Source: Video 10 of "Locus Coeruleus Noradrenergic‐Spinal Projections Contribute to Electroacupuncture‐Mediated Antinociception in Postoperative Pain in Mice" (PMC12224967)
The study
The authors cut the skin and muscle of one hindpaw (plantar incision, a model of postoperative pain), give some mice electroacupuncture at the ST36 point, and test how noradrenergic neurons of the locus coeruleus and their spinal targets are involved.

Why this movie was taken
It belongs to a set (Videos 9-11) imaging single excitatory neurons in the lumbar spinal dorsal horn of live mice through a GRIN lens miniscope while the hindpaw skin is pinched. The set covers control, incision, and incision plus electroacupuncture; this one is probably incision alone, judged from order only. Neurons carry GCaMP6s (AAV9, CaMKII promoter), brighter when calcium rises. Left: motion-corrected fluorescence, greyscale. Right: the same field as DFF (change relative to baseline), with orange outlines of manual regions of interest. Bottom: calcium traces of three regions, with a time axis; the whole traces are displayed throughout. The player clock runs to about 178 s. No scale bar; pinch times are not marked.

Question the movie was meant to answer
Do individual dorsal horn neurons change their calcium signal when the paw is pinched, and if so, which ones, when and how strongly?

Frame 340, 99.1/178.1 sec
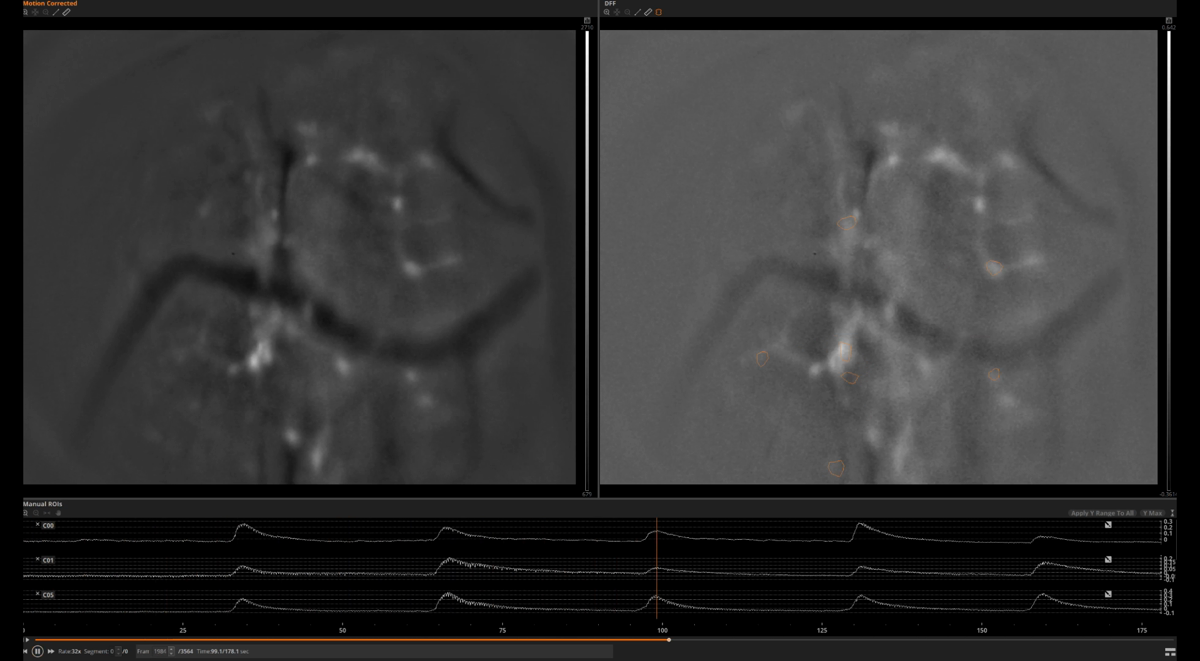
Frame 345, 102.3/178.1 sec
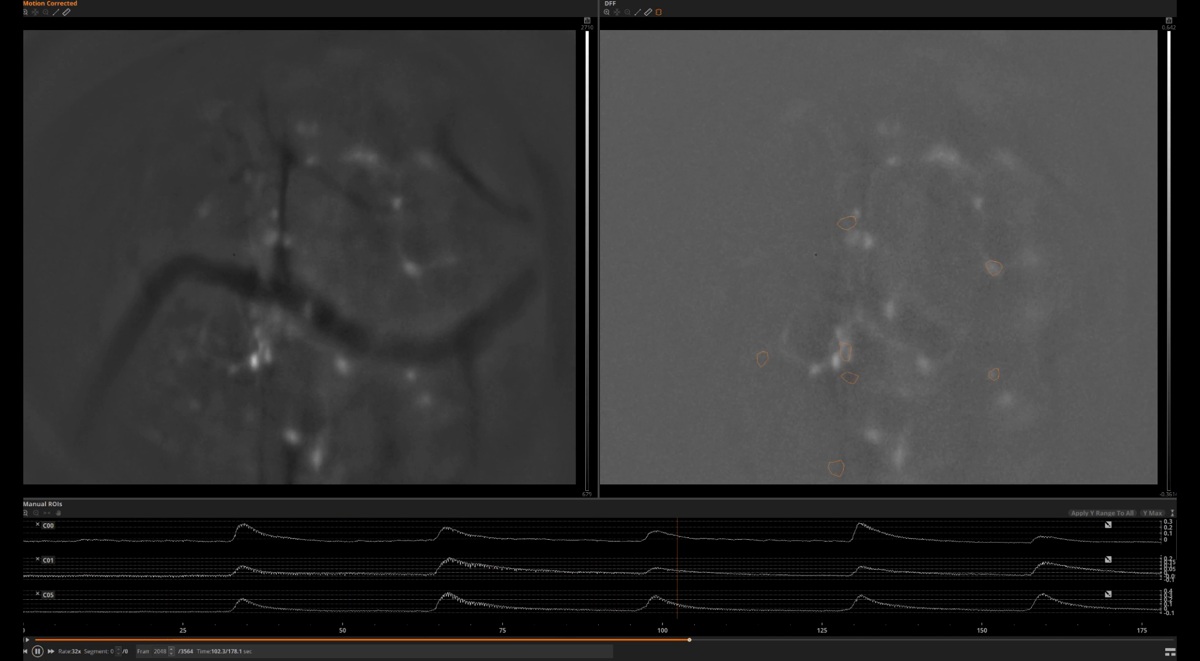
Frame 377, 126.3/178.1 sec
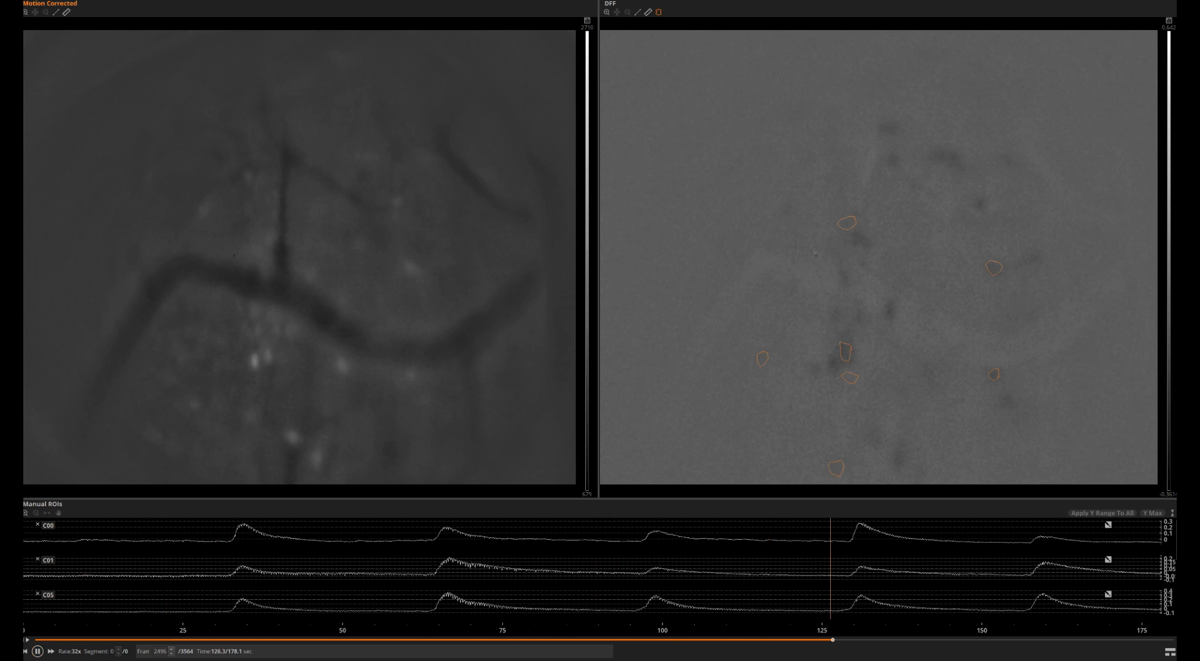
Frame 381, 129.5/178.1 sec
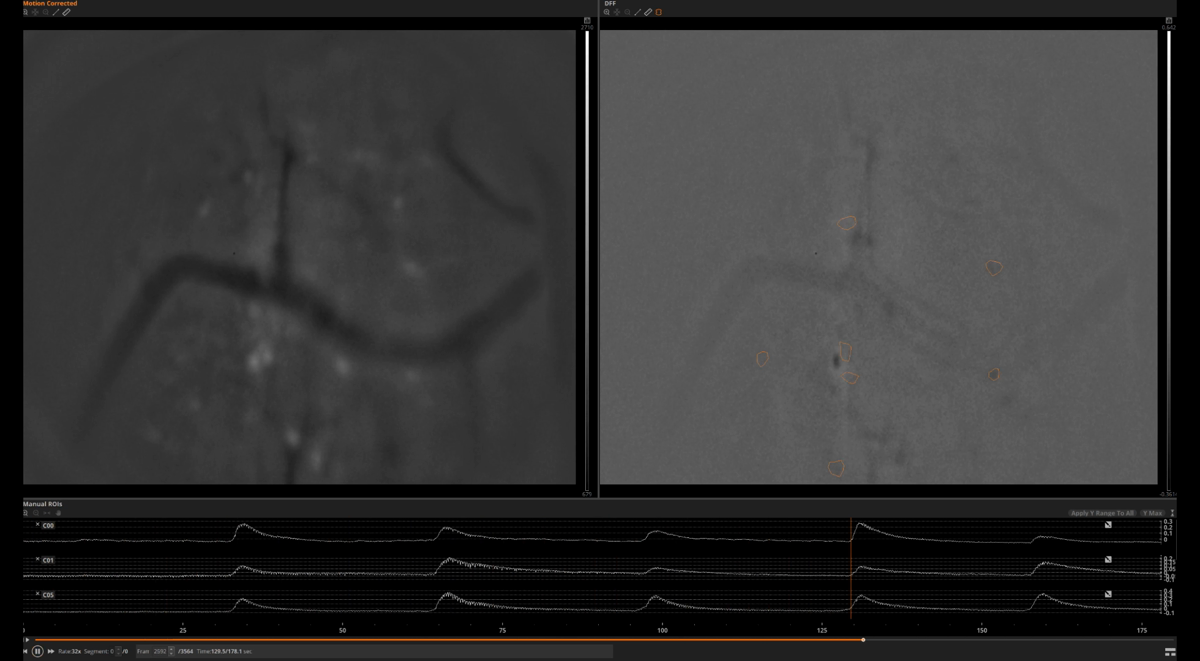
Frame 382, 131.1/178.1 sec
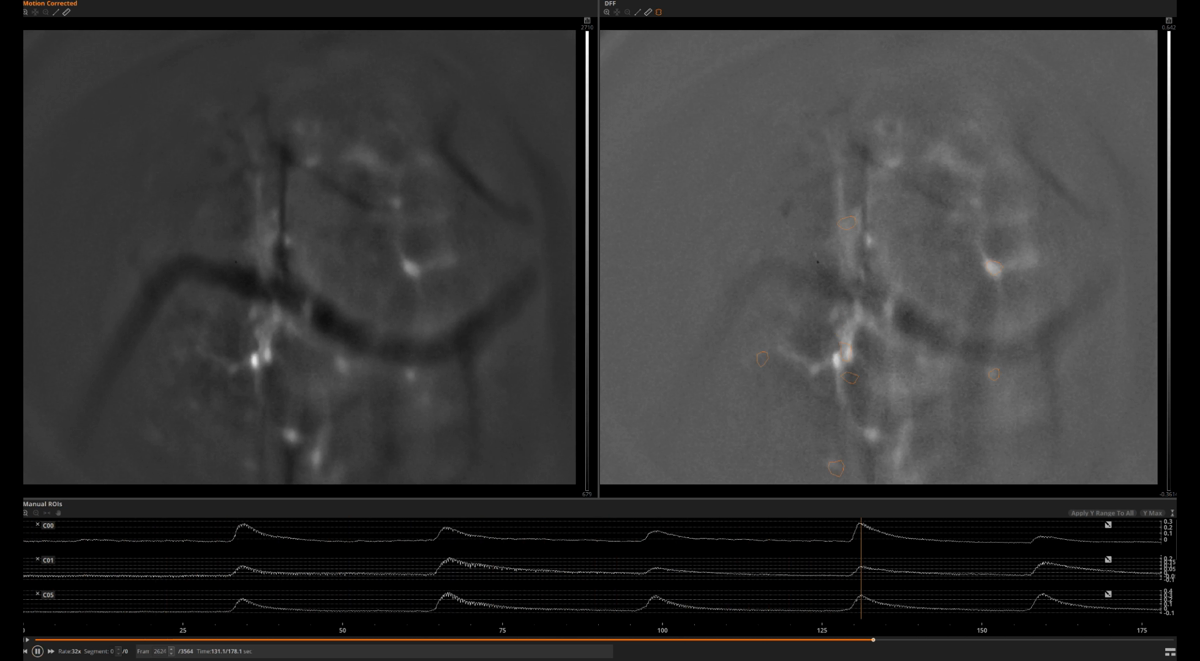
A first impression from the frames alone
A late, long-lasting responder appears only from the third response onward. Seen: the site is not bright in responses 1 and 2. It brightens from 99.1 s, keeps rising as the traces fall, is the brightest DFF spot at 134.3 s, outlasts its neighbours in frames 395 and 403, and is lit again in frame 431. Three repeats argue against chance. Inference: polysynaptic late drive, or an afterdischarge gained with repetition (wind-up-like). Its place against a vessel also allows a perivascular glial or mural cell with slow calcium, if expression leaked beyond excitatory neurons, or a vessel-related brightness change.

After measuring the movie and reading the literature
A late-peaking cell joins some spinal responses
In one recording, one cell-sized spot beside a spinal blood vessel was strong in responses 3 to 5 of 5, faint in the first and absent in the second, and peaked a few seconds after its neighbours, but the movie cannot show whether that delay is biological or why the cell joined when it did.

What cannot be tested comes first. The movie has no pinch marks, about 1.6 s between images, spatially filtered brightness and no cell marker, so neither cause nor cell type is settled.

The spot is real. At the right edge of the thin vessel it gains 12.6, 25.8 and 9.2 grey levels above local background in responses 3-5, against noise near 0.4. It peaks after the population median in all three, the only one of 31 spots active in those responses to do so. Its tail is among the longest in responses 3 and 4, with decay constants of 12.3 and 11.5 s, but not in response 5, at 4.4 s. Focus and motion recover well before the tail ends.

It is not new at response 3. Response 1 carries a weak signal of 5.6 levels, matched by 1 of 300 sham sites; response 2 carries none. Nor does it grow steadily, for response 5 is smaller.

Whether the cell starts late is open. Raw brightness already stands at 79% and 78% of peak on the first frame of responses 3 and 4, but only 29% in response 5; local fits give 36%, 36% and 1%. Neighbouring brightness pushes this site below baseline at onset, in this movie and in the control. Vessel correction lifts the first frames of responses 3 and 4, yet the maximum still comes later in nine of nine combinations. I added a synthetic prompt cell to responses 1 and 2: its peak came falsely late in 4-7 of 12 settings, depending on the measure. That matches response 3 but only half matches response 4. A real delay remains possible.

The ensemble gives the likeliest reason for uneven recruitment. Response 2 draws on other cells (pattern correlation 0.22-0.40, others 0.74-0.87). Four of 53 spots enter from response 3 on, where other pairs of silent responses give 0-5. I infer unequal hand pinches, about 55%. Against this, response 1 resembles 3-5 but barely drives the cell, and unequal pinches do not explain its late peak. True late drive (18%), glia or mural cell (12%) and wind-up (8%) remain; wind-up fits badly with 30 s gaps and a smaller, faster fifth response.

The same field before incision shows no positive transient here, in one recording; Video 11 shows another field. The source pools peaks and areas, and no outline covers the spot. The nearest opened paper, PMC4853475, shows pinch-dependent recruitment with a similar vector. What is left is one unidentified cell in one mouse.

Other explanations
1. True late drive (polysynaptic or slow recruitment), about 18%. For: late peak in 3 of 3 strong responses, 1 of 31 spots, R4 not fully matched by the injection test. Against: raw first frame is already 78-79% of peak in R3 and R4; R3 is matched by artefact.
2. Wind-up or afterdischarge gained with repetition, about 8%. For: bigger and long-tailed in R3-R4. Against: gaps of 27-33 s (wind-up trains 0.2-1 Hz), R1 weakly present, R2 nil, R5 smaller and fast-decaying, no late-entry class.
3. Perivascular glia or mural cell, about 12%. For: position, late peak, long tail; astrocytes show variable delay in pinch. My earlier argument that a prompt onset speaks against it is weakened, since promptness is not shown. Against: 7 of 7 vessel-adjacent comparators lack the repeated late peak; a spot not studied as vascular, (290,434), has the same long tail. No marker.
4. Optical or focus artefact as the whole signal, about 4%: vessel contrast recovers in 6-8 s, spot lasts about 20 s. As contributor to the delay and to the dark site at R1 and R2 onset: about 60%.
5. Bleed from the left neighbour, about 3% for R3-R5; possible share of the R1 signal.
These overlap; late drive and unequal recruitment can both be true.

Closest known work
Nearest, PMC4853475 (opened): miniscope with AAV9-CaMKII-GCaMP6f in mouse dorsal horn; partly overlapping ensembles for different stimuli, recruitment and amplitude depend on pinch pressure, duration on pinch duration, latency about 0.5 s; astrocyte delay variable. Same: preparation, stimulus-dependent recruitment. Left as new: one unidentified cell followed over five responses after incision, with late peak and uneven recruitment.
PMC4123881 (opened): differential pinch responses, pinch place matters; abdomen, L1.
PMC9440908 (opened): receptive field grows with stimulus intensity, capsaicin sensitisation; no within-series late entry in the passages read.
PMC7613464 (opened): wind-up and lamina I calcium imaging with 0.2-1 Hz trains; different timescale.
PMC8374708 (opened): lamina I projection neurons, repeat thermal ramps; no late entry in the passages read.
PMC8108464 (opened): dorsal horn astrocytes respond to noxious input via noradrenaline.
PMC11723817 (abstract in search only).

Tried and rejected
Rejected: drift and lasting defocus; saturation, peak near 90 of 255; neighbour bleed as the whole cause; a special class of late-entering cells, 4 of 53 against 0-5 for other pairs.
Withdrawn from my first version: 'onset prompt' and 'late onset mostly removed by correction'. The population timing, two-source fit and injection test do not support so strong a statement.
Not decisive: vessel-reference correction, because results vary with the reference and R5 stays late. A check's line 'as late or later 1, 0, 1' is a threshold-rounding slip; a check's fractions are used.
Faults: first load failed on memory; a check's maximum image includes title text and was not used, and its local match was judged by eye.

